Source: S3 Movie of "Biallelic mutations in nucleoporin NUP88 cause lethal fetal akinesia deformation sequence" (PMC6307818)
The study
The authors investigate NUP88 in families with a disorder of reduced fetal movement, and use zebrafish carrying a nup88 nonsense allele (sa2206, premature stop at amino acid 244) to ask what the gene does in development and in movement.

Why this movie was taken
It belongs to a touch-evoked escape assay comparing wild-type, heterozygous and homozygous mutant larvae, one genotype per movie. This one shows a single heterozygous (nup88+/-) larva at 4 days post fertilization. The larva was embedded in 2% low melting point agarose and the agarose around its tail was cut away, so the head is held and the tail is free. The stimulus is a touch to the trunk or tail with a plastic pipette tip. Single-panel greyscale view, no fluorescent marker; recorded at 300 frames per second (about 3.3 ms per frame). No clock or scale bar is visible in the frames supplied.

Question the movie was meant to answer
Does a larva with one mutant copy of nup88 react to touch, and if so, how does its tail move and for how long?

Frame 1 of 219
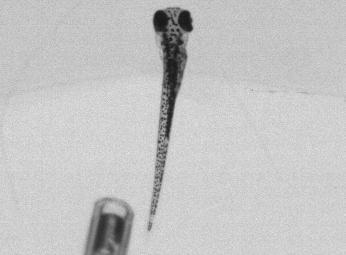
The larva is at rest, and its escape circuit has not yet been triggered. Its free tail lies almost straight, with no bend that would show one flank contracting harder than the other. The pipette tip sits beside the end of the tail, apparently without touching it. The agarose edge crosses the trunk, so the head cannot turn and any response must appear as bending behind that edge.

In zebrafish of this age, touch to the trunk or tail excites somatosensory neurons, mainly Rohon-Beard cells, whose endings branch through the skin. They drive spinal interneurons and hindbrain reticulospinal cells, including the Mauthner cell. Motor neurons on one side then release acetylcholine onto fast muscle while commissural inhibition silences the other side, giving a strong first bend. Spinal rhythm circuits follow with alternating, head-to-tail waves of contraction.

The touch tests this whole chain, so a weak response alone could not identify the faulty link. NUP88 is a nuclear pore component, and disorders of reduced fetal movement often involve the neuromuscular junction or muscle. This larva keeps one functional nup88 copy, which is probably enough for movement. Its dark eyes, patterned melanophores and straight body show no gross malformation, but stillness before touch says nothing about motor ability.

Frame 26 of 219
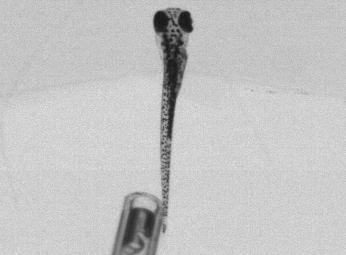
The larva is now receiving the touch, but its escape has not clearly begun. The tail end stays nearly still while the pipette closes in, apart from a slight shift that may be water pushed ahead of the tip. Contact seems to come at about frame 18, roughly 55 ms into the movie. The distal tail then moves away together with the advancing plastic, so most of this displacement is probably passive.

The tail moves a little faster over the last few frames than just before. This could be the first weak contraction of the flank opposite the pipette, but pushing explains it as well, because there is no sharp bend and the trunk nearer the agarose hardly moves.

Pressure on the skin is probably now bringing touch-sensitive endings toward firing threshold. About 25 ms of apparent contact without an obvious bend does not show a defect: the first contact may be too light, and a side-by-side overlap cannot fix its exact moment.

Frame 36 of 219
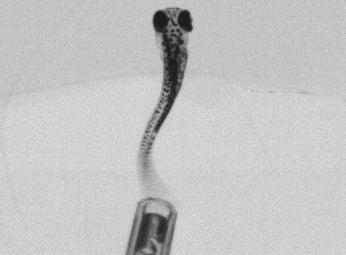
The larva has now launched its escape. Its tail still rides along with the pipette until frame 29, so the earlier displacement was indeed mostly passive. By frame 31 it curves away by itself, and by frames 33-34 it has swung into a deep bend well clear of the plastic. The flank opposite the touch must be shortening, probably through fast muscle fibres recruited together while commissural inhibition quiets the touched side.

By frame 36, under 10 ms later, the front part of the free tail has bent toward the touched side while the blurred end still trails in the opposite curve. This S-shape fits a counterbend travelling from head to tail, driven by alternating spinal activity, although elastic recoil and water drag may contribute.

Sensory input, motor output and muscle therefore work in this heterozygote. The roughly 40 ms from apparent contact to bending is not a reliable latency, because effective contact is uncertain, and Mauthner involvement cannot be judged.

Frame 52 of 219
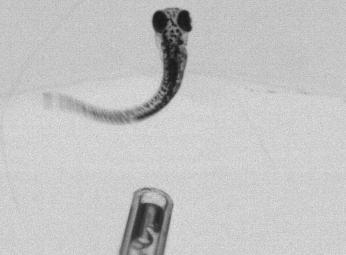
The larva is now in fast, repetitive tail beating, so its spinal circuits are turning one touch into rhythmic output. The counterbend at frame 36 stalls at frames 38-40 with the tail end against the pipette, then grows into a deep bend toward the touched side by frames 43-44. The tail is back near the midline about 10 ms later, meets the pipette again near frame 47, then bends out once more by frame 52. Similar postures recur about eight frames apart (41 and 49), roughly 27 ms per cycle, or 35-40 Hz.

Both large bends go to the touched side, with no equal swing past the midline. The opposite flank probably contracts to pull the tail back, although elastic recoil and water drag may help. The pipette near the midline is probably blocking the other half of each beat, and its contacts may excite skin afferents again; a turning bias could add to the asymmetry.

The opposite-side curve of the first bend runs off toward the tip by about frame 42, and a weaker one follows it tailward at frames 46-51. Both fit a head-to-tail swimming wave, although passive lag of the thin tail could contribute. Nothing shows early fading of neuromuscular transmission or muscle force.

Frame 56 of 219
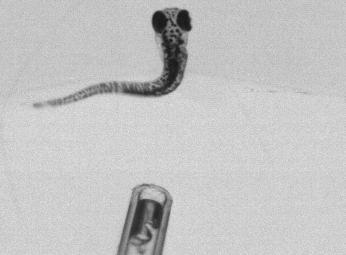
The larva is still driving its second large bend toward the touched side, now mostly from the front of the free tail. Over about 13 ms the trunk bends more tightly near the agarose edge, while the middle of the tail sweeps headward. Fast muscle on the concave, touched flank is probably still shortening there, although the fixed body concentrates bending at that edge. The pipette stays well clear of the tail, so contact is not forcing this deepening, though the brush near frame 47 may have renewed the sensory drive.

The distal tail does something different: its slight reverse curl at the tip becomes a broad opposite curve by frame 56, giving an S-shape, and its end drifts back slightly. This could be the next opposite-flank contraction starting in the rear segments while the front is still bending. Water drag and whip-like lag of the thin tail could also contribute.

The distal tail was already at its sharpest angle near frame 52, but the front keeps bending. This bend is therefore longer than the beats of about 27 ms before it, so the rhythm may be slowing.

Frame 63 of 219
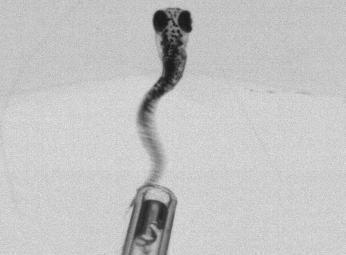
The larva is reversing its second large bend, most likely by contracting the flank opposite the touch along the middle of the tail. The distal tail sweeps back first, within about 7 ms, while the front of the tail stays almost at right angles to the trunk until about frame 58. Passive drag should make the tip lag, and elastic recoil alone should straighten the tail; instead the mid-tail counterbend deepens, so active muscle is the better explanation. That counterbend then shifts headward, the reverse of the tailward waves in the earlier fast beats.

By frame 60 the tip meets the pipette's edge and the sweep slows abruptly. The tail behind the counterbend keeps moving toward the midline while the tip is held back, so the new distal curve is probably partly imposed by the plastic. The contact could also excite skin afferents again, so later beats may not reflect the first touch alone.

The front reaches its deepest bend near frame 58, about 20 ms after the distal tail did near frame 52. Tail segments therefore seem to lead this beat, although the held trunk could delay the front.

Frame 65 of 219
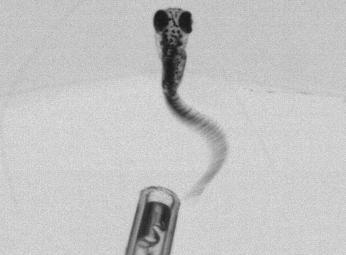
The larva now throws its tail past the midline to the side opposite the touch, the first large swing that way since the initial escape bend. Within about 7 ms the bend at the agarose edge unwinds and reverses, and the middle of the tail sweeps across. Elastic recoil should only straighten the body, and release from the pipette cannot account for the new bend at the base. Fast muscle on the opposite flank is therefore probably shortening while the touched flank relaxes, as alternating spinal drive predicts. The one-sided beating up to frame 52 was thus not an inability of the opposite flank, and the pipette probably helped to cut those swings short.

The tail end slides off the pipette, yet the distal tail keeps its curve toward the touched side. Plastic alone therefore no longer explains that curve; water drag or the next touched-flank contraction could. The new opposite-side bend has moved from the mid-tail to the base, so this beat again passes headward.

The swing comes about 30 ms after the frame-56 bend, about twice half of the early 27 ms cycle, so the rhythm has slowed; the contact at frames 60-63 may have delayed it too.

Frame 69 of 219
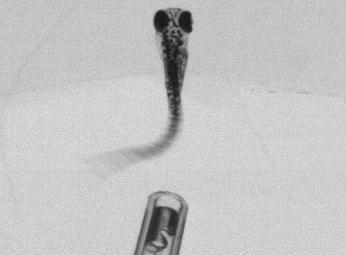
The larva reverses again, whipping its tail across the midline back toward the touched side. The farthest reach to the opposite side comes at about frame 66, when the tail is sharpest and nearly still; the return sweep then fills the next 10 ms, fastest in the distal tail. The bend at the agarose edge unwinds until the front of the free tail lies almost straight, which relaxing opposite-flank muscle and elastic recoil could explain.

The curve toward the touched side, seen in the distal tail at frame 65, persists and moves up into the mid-tail, and the tip now leads the sweep. Drag should make the tip trail, so drag, which I allowed as an explanation for this curve at frame 65, cannot sustain it here. Touched-flank fast muscle is probably contracting in those segments, as alternating spinal drive predicts. The tip may brush the pipette near frame 67, but it crosses without slowing.

The tail is still moving at frame 69, so this bend peaks at least 43 ms after frame 56, about 23 Hz or slower. The broad sweep shows no clear loss of output.

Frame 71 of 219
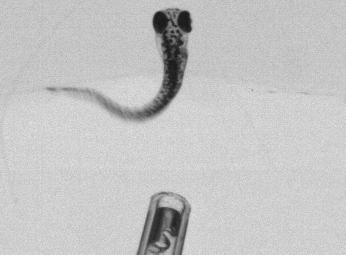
The larva drives another large bend toward the touched side, now recruiting the front of the free tail and the trunk. The front tail, nearly straight at frame 69, curves strongly within about 7 ms, and the trunk bends even around the agarose edge. Fast muscle on the touched flank is probably shortening there, since elastic recoil would only straighten the body. The mid-tail bend was already present, so the curvature again spreads headward; the held trunk may shape that pattern.

The tip sweeps headward quickly, then is sharp and almost still at frame 71, while the mid-tail remains blurred. The distal tail now curves back toward the opposite side. Drag, early opposite-flank contraction, or the tip meeting the agarose edge could explain this.

The distal tail last reached this extreme near frames 52-53, so the cycle is now about 60 ms, or 16-17 Hz, less than half the early beat rate. The pipette contact may account for part of the delay. The depth of this bend shows no obvious loss of motor output.

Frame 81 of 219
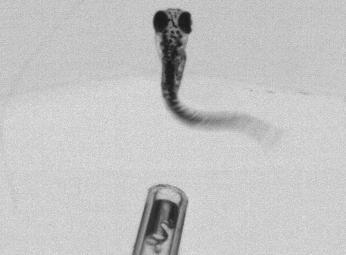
The larva reverses again and drives another large swing past the midline to the side opposite the touch. The bend toward the touched side peaks in the mid-tail near frame 73, about 57 ms after the same region peaked at frame 56, or roughly 17 Hz; the front peaks a little later, near frames 75-76. The tail then crosses the midline by about frame 79, and its blurred end is still moving at frame 81. It may brush the pipette without obvious slowing.

The opposite-side curve seen in the distal tail at frame 71 persists and shifts headward, through the mid-tail by frame 78 to near the agarose edge by frame 81. This makes early opposite-flank contraction its best explanation.

Successive bends have now travelled headward, unlike the fast early beats, whose curves ran tailward. Restrained zebrafish larvae are known to struggle with slower, large bends activated tail-to-head, and this larva has probably switched to that pattern, though fixation also shapes the bends and only muscle or nerve recording could confirm it.

At frame 81 the tip curves back toward the touched side, from drag or the next contraction. Amplitude shows no clear fading.

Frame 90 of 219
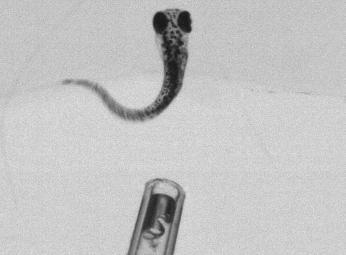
The larva completes another reversal, from an opposite-side bend peaking near frames 82-83 to a deep bend toward the touched side, nearly stationary at its tip by frame 90. The distal tail starts the return and leads the sweep while the front stays bent toward the opposite side. The touched-side curve then passes through the mid-tail by frame 87 and reaches the trunk near the agarose edge by frame 90. This supports touched-flank contraction, rather than drag, as the source of the tip curve at frame 81, and it fits tail-to-head struggling, although body fixation could still shape the pattern.

The sweep repeats the one at frames 67-71 almost posture for posture, 19 frames or about 63 ms later, so the larva now cycles at roughly 16 Hz. The tip crosses the pipette's edge near frame 87 without clearly slowing, so pipette delay is not needed to explain this slower cycle; the spinal rhythm itself probably runs at this pace.

The tip curves toward the opposite side at frame 90, from early contraction, drag or agarose contact. Alternating output shows no clear fading.

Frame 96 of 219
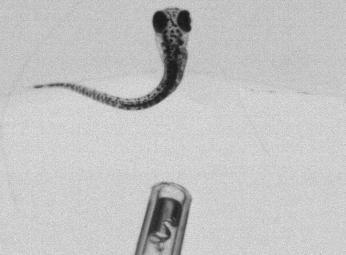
The larva breaks its rhythm here, holding its tail over to the touched side instead of swinging back. After the comparable posture at frame 72, the tail recrossed the midline within about 23 ms. Now, 20 ms after frame 90, it still lies far out to the same side and is sharp and slow-moving. This is the first sign that alternating drive is slowing or pausing.

Both tail curves loosen as the tip slides outward, yet the trunk stays strongly bent near the agarose edge. Touched-flank muscle there is probably still active or only slowly relaxing, while the mid-tail straightens through reduced contraction and elastic recoil. The distal opposite-side curve flattens rather than spreading headward, which weakens early opposite-flank contraction as its cause at frame 90, or means that contraction was cut short.

The tip lies near the cut agarose, so contact could be delaying its return. A falling spinal command is the simpler reading, but fatigue cannot be excluded, and a single pause is no evidence of a nup88 defect.

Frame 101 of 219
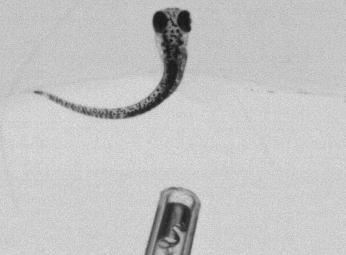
The larva is letting its last bend unwind slowly, so the alternating motor drive has probably stopped or paused. Over about 17 ms the middle of the tail drifts a short way back toward the midline and the trunk bend opens slightly, while the whole tail stays sharp. The earlier return crossed the midline in about 23 ms; this one is still far out on the touched side 37 ms after frame 90.

During the slower, large beats the distal tail led each reversal with a fresh counterbend. Now the tip lags, the opposite-side curve in the distal tail disappears, and the S-shape becomes one shallow C. Relaxing touched-flank muscle, elastic recoil and water drag could produce this without opposite-flank contraction, although weak residual drive or tip contact with the agarose could also slow the return.

The pipette is clear of the tail, so it is not holding the bend. Vigorous beating has lasted roughly 200 ms so far, but another bout could follow.

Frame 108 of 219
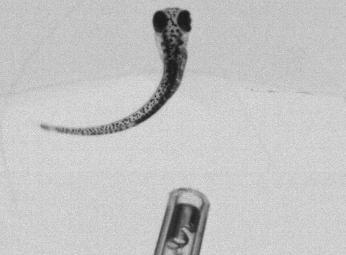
The larva keeps unwinding the same bend without a new beat, so its alternating drive has now been off or very weak for about 60 ms since frame 90. That is about a whole earlier slow cycle, yet the tail is still over on the touched side. A pause in spinal rhythm now fits better than a single delayed reversal.

The tail opens as one smooth C with no counterbend, and the trunk bend near the agarose edge loosens too. Touched-flank muscle is probably relaxing along the body while elastic recoil straightens it against water drag. The tip moves well clear of the cut agarose but still returns slowly, so contact there cannot explain the slow return now.

The tip does speed up modestly over these 23 ms. Fading touched-flank tension or release from the agarose could allow this, and weak opposite-flank contraction remains possible. The pipette stays clear of the tail, so nothing here shows a second stimulus.

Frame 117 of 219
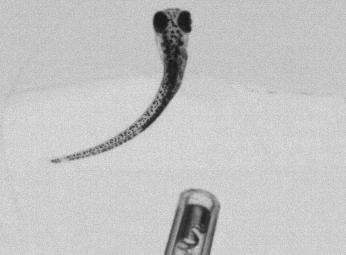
The larva is still relaxing from its last bend, and the slowing return favours passive straightening over a new beat. Over these 30 ms the tail opens smoothly toward the midline without a counterbend, while the tip's speed falls to roughly half. A damped elastic body behaves this way, because recoil weakens as curvature is lost and water drag absorbs the motion. Opposite-flank contraction should instead speed the sweep or bend the tail afresh, so it now looks less likely as the cause of the modest speed-up I noted at frame 108.

The distal tail is now almost straight, with most remaining curvature in the trunk and front of the free tail. Touched-flank muscle there may keep some residual tone, although thicker tissue and the agarose hold could also slow its recovery.

About 90 ms, one and a half slow cycles, have passed since frame 90 without a reversal. The bout has probably ended, but the larva could still start another.

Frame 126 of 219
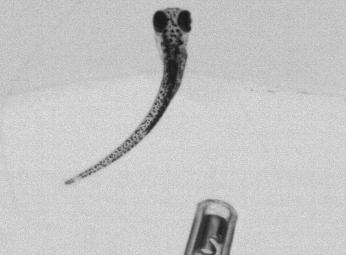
The larva stays out of its swimming rhythm and keeps straightening passively. The front of the free tail and the trunk, which held most of the remaining curvature at frame 117, open a little further, and the nearly straight distal tail is carried toward the midline with them. No counterbend forms and nothing flicks or blurs. Touched-flank muscle is probably still losing tension while recoil of the notochord, skin and muscle works against water drag.

The tip moves at a roughly even pace over these 30 ms instead of slowing further, as simple damped recoil would predict. Gradual loss of residual tone in the trunk could sustain that pace, and weak opposite-flank activity or water drawn along by the withdrawing pipette cannot be excluded.

About 120 ms, or two slow cycles, have now passed since frame 90 without a reversal, which strengthens the view that the bout has ended. The pipette is retreating, so no new touch is being delivered.

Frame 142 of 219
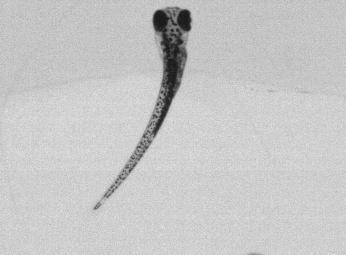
The larva's swimming circuit remains silent, and its body keeps relaxing toward rest. Over these 53 ms the trunk and front of the free tail unbend, carrying the nearly straight distal tail toward the midline as one shallow C. No counterbend forms, and the tip slows by roughly a quarter, as damped recoil predicts when stored bending is lost.

The pipette speeds up as it leaves while the tail slows, so water drawn along by it, which I allowed at frame 126, is unlikely to be the main driver. Weak opposite-flank activity also looks less likely, though not excluded. The remaining curve is still toward the touched side, probably from lingering touched-flank tone or slow recovery of thicker trunk tissue beside the agarose.

About 173 ms, roughly three slow cycles, have passed since frame 90 without a reversal. This heterozygote thus stopped beating after about 200 ms of vigorous movement; an orderly end to the bout explains this without invoking muscle failure, though imaging alone cannot exclude fatigue.

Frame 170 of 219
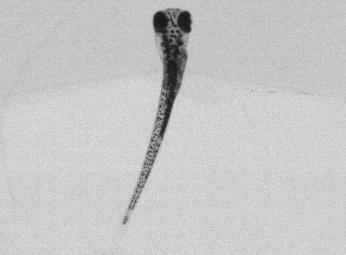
The larva continues its slow return to rest, with no sign that the swimming circuit restarts. Over about 93 ms the free tail opens as one smooth, shallow C, still curved toward the touched side, with no counterbend. The tip slows to about half its starting speed as the remaining bend shrinks, as expected of a damped return toward a straight resting shape. The slowing goes on after the pipette has left view, so a second touch is not involved.

The slow pace is informative. During beating each flank gave way to the other within about 30 ms, but this bend has been unwinding for about 267 ms since frame 90, more than four slow cycles. Lingering fast-fibre contraction alone is therefore unlikely. Fading low-level drive to slow fibres could set the pace, and so could slow, viscous recovery of the tissue itself or the hold of the agarose. Neither reading points to a nup88 defect.

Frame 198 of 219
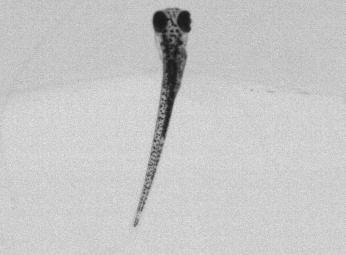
The larva's swimming circuit stays silent and its body continues to settle, but the return is now fading while a slight bend remains. Over about 93 ms the free tail opens slightly as one shallow C, with no counterbend or flick. More than half of the tip's travel comes in the first 30 ms; afterwards it creeps at less than half that speed.

The tail is slowing several degrees short of the nearly straight posture it held before the touch. Damped recoil toward that posture would give this slowing only with a long final tail, so the larva may instead be settling toward a new, slightly bent balance on the touched side. Low tonic drive to slow fibres on the touched flank could hold it, as could the trunk having shifted in the agarose during struggling; the movie cannot separate these.

About 360 ms, roughly six slow cycles, have passed since frame 90 without a reversal. The vigorous response therefore remains a single bout of roughly 200 ms, and the residual bend does not itself indicate a nup88 defect.

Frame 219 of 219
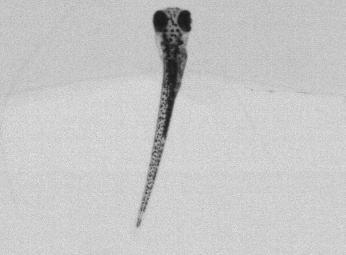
The larva ends the movie with its swimming circuit silent and its body still relaxing very slowly. Over these 70 ms the tail tip creeps only slightly further toward the midline, and the shallow bend toward the touched side barely changes, with no counterbend or flick. Since about frame 145 the return has followed one smooth decay with a time constant near 75 ms, levelling off about 4 degrees from the starting posture. This favours the new, slightly bent balance I suggested at frame 198 over a long relaxation tail. Slow-fibre tone, slow tissue recovery or a shifted trunk could each explain the remaining bend.

About 430 ms, roughly seven slow cycles, have passed since frame 90 without a reversal. This heterozygote therefore answered touch with one bout of about 200 ms, first fast beats of about 27 ms, then large side-to-side bends near 16-17 Hz, so sensory input, spinal alternation, neuromuscular transmission and muscle all worked. One functional nup88 copy is evidently enough for a vigorous response in this larva, but subtle deficits in speed, force or duration would need comparison with wild-type and homozygous siblings.

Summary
Touch excites skin sensory neurons, which drive hindbrain and spinal circuits. Motor neurons then contract fast muscle on alternating flanks. None of these cells is labelled, so their roles come from other work.

Apparent contact came at about 57 ms (frame 18), but the tail was mostly pushed until frame 29. Active bending began near 100 ms (frame 31), away from the touched flank; in other work, physical touch also makes young larvae turn first to the opposite side (PMC4904276). Quick beats of about 27 ms followed (frames 36-50), their curves running tailward. From about frame 55 the larva made slower, larger bends whose curves ran headward (S-shape at frame 63), about 57-63 ms per cycle. The last bend, toward the touched side, was reached near 297 ms (frame 90). Beating thus lasted about 200 ms. The tail then unwound for about 430 ms without a counterbend, ending about 4 degrees from its starting posture.

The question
The movie answers this clearly for one larva: a nup88 heterozygote does react to touch. Its tail makes an initial bend (frames 31-34), quick beats, then deep bends to both sides at roughly 16-17 Hz (to frame 90). Beating lasts about 200 ms before a slow return (frames 90-219). Touch sensing, spinal alternation, neuromuscular transmission and muscle must all work.

It answers only partly whether the response is normal. Effective contact is uncertain, so latency is unreliable, and the tail meets the pipette again near frames 39, 47 and 60, which may have cut swings short or prolonged the bout. In the study's companion movies, one wild-type larva beat for about 430 ms and one homozygous mutant for about 140 ms. With one larva each and different touches, these durations cannot be read as a gene-dose effect, and mild deficits remain open.

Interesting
1. The larva seems to switch motor pattern: fast beats with tailward curves (frames 33-51) give way to slow bends that start in the tail and move headward (frames 55-90). This could be a change from escape swimming to struggling, which other work describes in restrained larvae. I am moderately confident, because the fixed trunk also shapes bending. The companion larvae also slow after their first quick beats, so slowing is not special to this genotype. Paired ventral-root or muscle recordings at two body levels would show the activation order.

2. Beating stops with the tail far to the touched side, and the tail then straightens over about 430 ms, its later part with a time constant near 75 ms. Fast-fibre relaxation alone seems too quick; fading slow-fibre tone or slow viscous and agarose-limited recovery could explain it. The wild-type and homozygous larvae in the companion movies end with a similarly slow return, so it is unlikely to be a nup88 effect. Slow-muscle recordings, with passive release of a paralysed tail as comparison, would separate the causes.

3. The pipette touched the tail at least three more times, twice during the fast beats. The one-sided early bends and perhaps the change to struggling may depend on this renewed contact. Confidence is low, because contact and timing cannot be separated here. Brief, non-obstructing water-jet stimuli in many siblings of each genotype would test it.

